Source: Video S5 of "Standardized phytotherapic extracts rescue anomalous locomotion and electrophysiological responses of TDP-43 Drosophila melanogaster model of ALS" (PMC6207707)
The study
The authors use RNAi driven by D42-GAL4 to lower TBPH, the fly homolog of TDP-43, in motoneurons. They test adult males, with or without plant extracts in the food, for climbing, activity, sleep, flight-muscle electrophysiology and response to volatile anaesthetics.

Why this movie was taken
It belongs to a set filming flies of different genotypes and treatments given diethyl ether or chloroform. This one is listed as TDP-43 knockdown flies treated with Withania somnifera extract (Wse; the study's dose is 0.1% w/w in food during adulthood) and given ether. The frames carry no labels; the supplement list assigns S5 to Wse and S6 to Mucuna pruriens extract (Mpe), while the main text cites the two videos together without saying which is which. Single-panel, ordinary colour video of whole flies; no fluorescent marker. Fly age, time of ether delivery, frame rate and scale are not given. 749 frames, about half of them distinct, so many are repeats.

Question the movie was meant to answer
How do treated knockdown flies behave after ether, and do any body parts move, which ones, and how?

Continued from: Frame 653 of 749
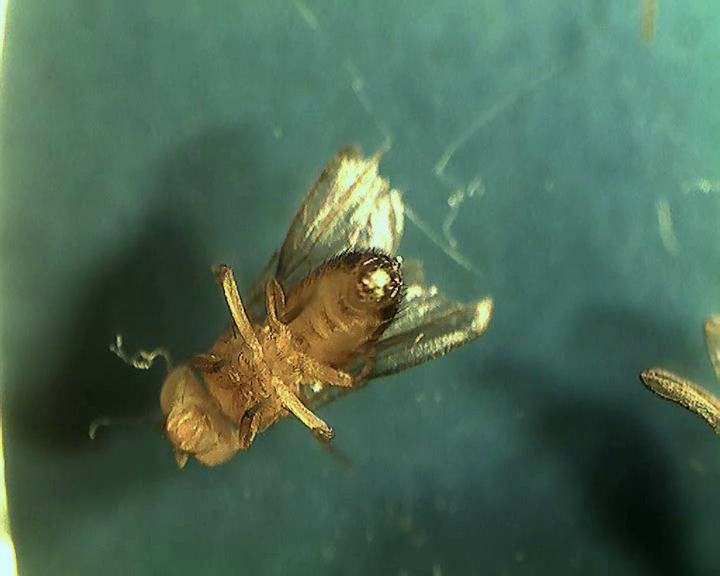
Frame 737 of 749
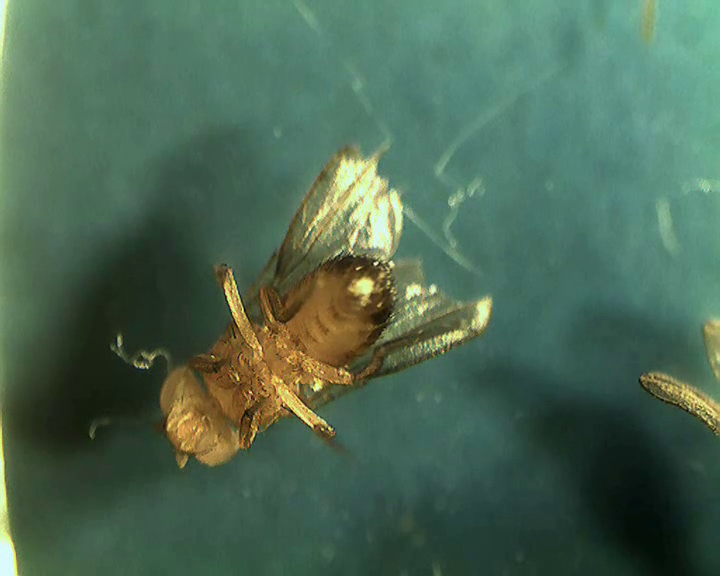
The near hind leg twitches several times, and the abdomen gives up its long extended posture in one quick step. At first the abdomen rests long with its bristles crisp and the hind leg's distal part clear along the wing. That distal part smears briefly while the abdomen is still long. The abdomen then shortens within a few frames, its bands and bristles softening, and holds its new length to the end. That length is about its usual resting one, so this could be a contraction, or tone that had held the abdomen extended being let go. It is not a sustained spasm.

The hind leg's distal part vanishes and reappears along the wing more than once afterwards, while the abdomen stays the same length. Leg twitches before and after the abdominal change, without matching changes in the body wall, favour brief volleys in thoracic leg motoneurons that are only loosely tied to the abdomen. The other hind leg leans gradually outward, perhaps displaced by the flank or slowly relaxing.

Head and thorax stay fixed, and the probable neighbour barely shifts until a small late movement. Thus local motor output persists near the movie's end without righting. Whether TBPH loss or Withania contributes still needs matched controls.

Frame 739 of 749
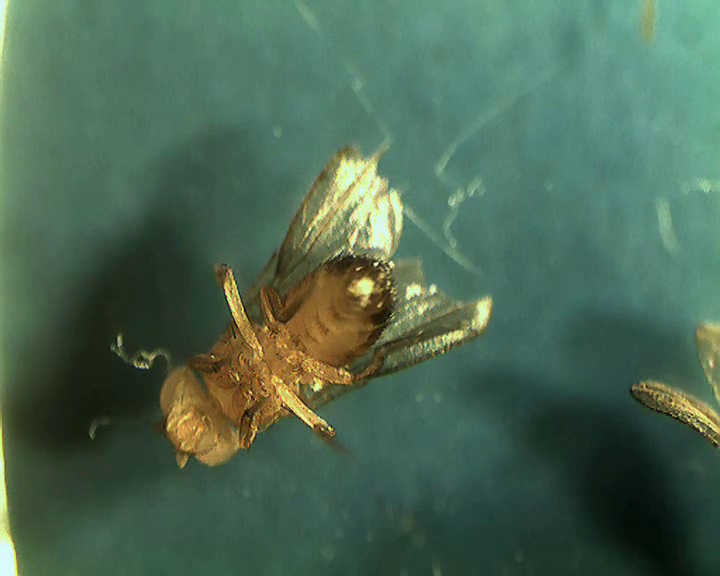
The probable neighbour moves now, while this fly's abdomen and legs hold still. Within two frames the neighbour's bristly leg and the paler part beside it advance together toward this fly, both keeping crisp outlines. Parts that shift by similar amounts in the same direction suggest that a larger limb segment or the body carries them, rather than one distal joint flexing. A brief motor volley in that animal is probable, since it repeats the quick joint advances seen earlier, but its body is out of view and a passive slip or roll remains possible.

This fly's abdomen keeps its usual resting length, and its hind leg still lies along the wing, so no new burst has begun. Its stillness argues against a shared jolt and against tight coupling between the two animals' movements.

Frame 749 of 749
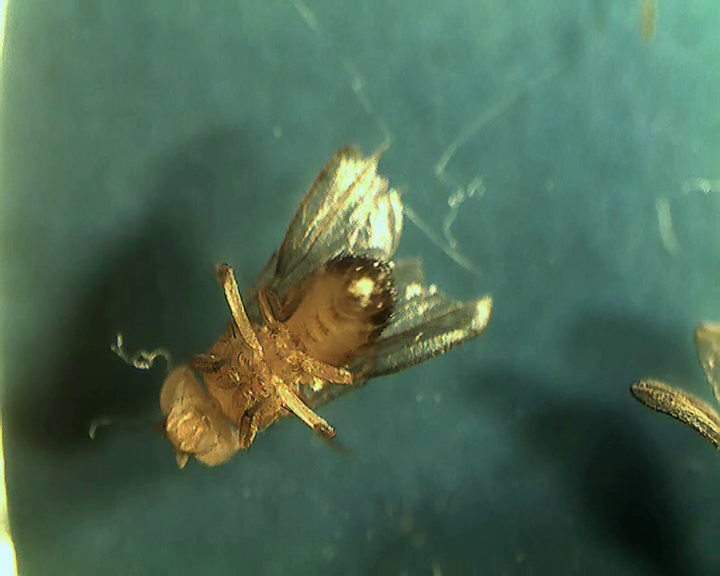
The hind-leg motor circuit twitches once more as the movie ends, this time with little help from the abdomen. The leg's distal part lies sharp along the wing for the first half of the interval, then vanishes abruptly and is back only as a faint smear in the last frame, so it is probably still moving. Its thicker proximal segment stays sharp and in place, which points to movement at a more distal joint, unlike the earlier wide sweeps.

The abdomen keeps its resting length, with only the flank beside the leg softening. A push from the abdomen is therefore unlikely, and a brief volley in thoracic leg motoneurons is more probable. No abdominal burst accompanies it.

The other hind leg, the middle legs, head, thorax and wings stay put or nearly so, and the probable neighbour holds its advanced position. Local leg output thus persists to the end without righting; its cause still needs matched controls.

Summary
Motoneurons in the thoracic ganglia drive the legs, and those in the abdominal nerve cord drive the segmental body wall. Ether should depress both, along with the central circuits for posture and righting. This fly stayed on its back without righting from frame 1 to 749, yet local motor output persisted. No frame rate is given, so times are frame numbers. After a small twitch near 40, the abdomen contracted strongly by 89, released partly by 101 and shortened again by 113. Smaller bursts followed near 175, 205, 229 and 299, and stronger ones near 351, 417, 537 and 587. Both middle legs jerked with the abdomen near 105–113, 175 and 229, and one tucked its distal part away alone (141–145, 243–251). From about 405 the hind legs dominated: both swept with their proximal segments near 413–420, 441–447 and 529–535, and the near one again near 579–589. The abdomen then stayed unusually long from about 620 until a quick return to its usual length near 680. The near hind leg kept twitching distally to 749. Probably, intermittent volleys reached separate motor pools with variable coupling.

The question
The movie shows clearly that body parts move, and which. The abdomen shortens abruptly and re-extends. The near hind leg flexes and re-extends distally throughout, sometimes before the abdomen moves (71–81, 499–501), and sweeps at a joint nearer the body in the strongest bursts. The other hind leg sweeps with it or alone, and the middle legs jerk mainly before about 375. Head and thorax were at most nudged near 579–615, and no proboscis extension was seen. The supplement lists this movie as treatment preventing the ether effect seen in untreated knockdown flies (S1, described there as spastic paralysis with shaker-like movements). The S1 fly holds its legs stiffly raised with two large leg jerks; this fly's legs stay folded or held out to the sides, so that posture is absent. It is not still, however: it moves abruptly and often, whereas the two GAL4 control flies (S3) mostly reposition their legs more slowly and the Mucuna-treated fly (S6) moves little. With one or two flies per movie, different magnifications and unknown ether timing, these comparisons cannot establish rescue or attribute the movements to knockdown or Withania.

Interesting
1. Motor output seems to shift along the body: middle-leg jerks dominate early, and bilateral hind-leg sweeps appear only after about 405. Changing ether depth might alter which thoracic segments fire. Confidence in the shift is moderate, in the cause low. Longer filming with timed ether delivery and recordings from middle- and hind-leg muscles would test this.

2. Abdominal and leg bursts sometimes coincide (175, 229, 417, 537, 587) and sometimes separate (153–157, 243–251, 517, 749). Ether may leave segmental circuits active while weakening their coordination; in larvae, loss of TBPH itself disturbs motor burst rhythm and coordination (PMC5692131), so knockdown is an alternative. Confidence is moderate for variable coupling and low for either cause. Paired leg and abdominal muscle recordings in knockdown and control flies, including after cutting connectives between neuromeres, would separate them.

3. Strong abdominal contractions develop within a few frames, but recovery often takes tens (351–375, 417–475, 537–559), and late in the movie the tip turns outward abruptly (571–579, 601–617). Slow recovery may be elastic and hemolymph-driven, whereas the outward turns look active. In other adult flies, ventral abdominal motoneurons and muscles are needed for abdomen folding (PMC5702315), so their activity or release could move the tip. Confidence is low; silencing those motoneurons just after a burst would test it.

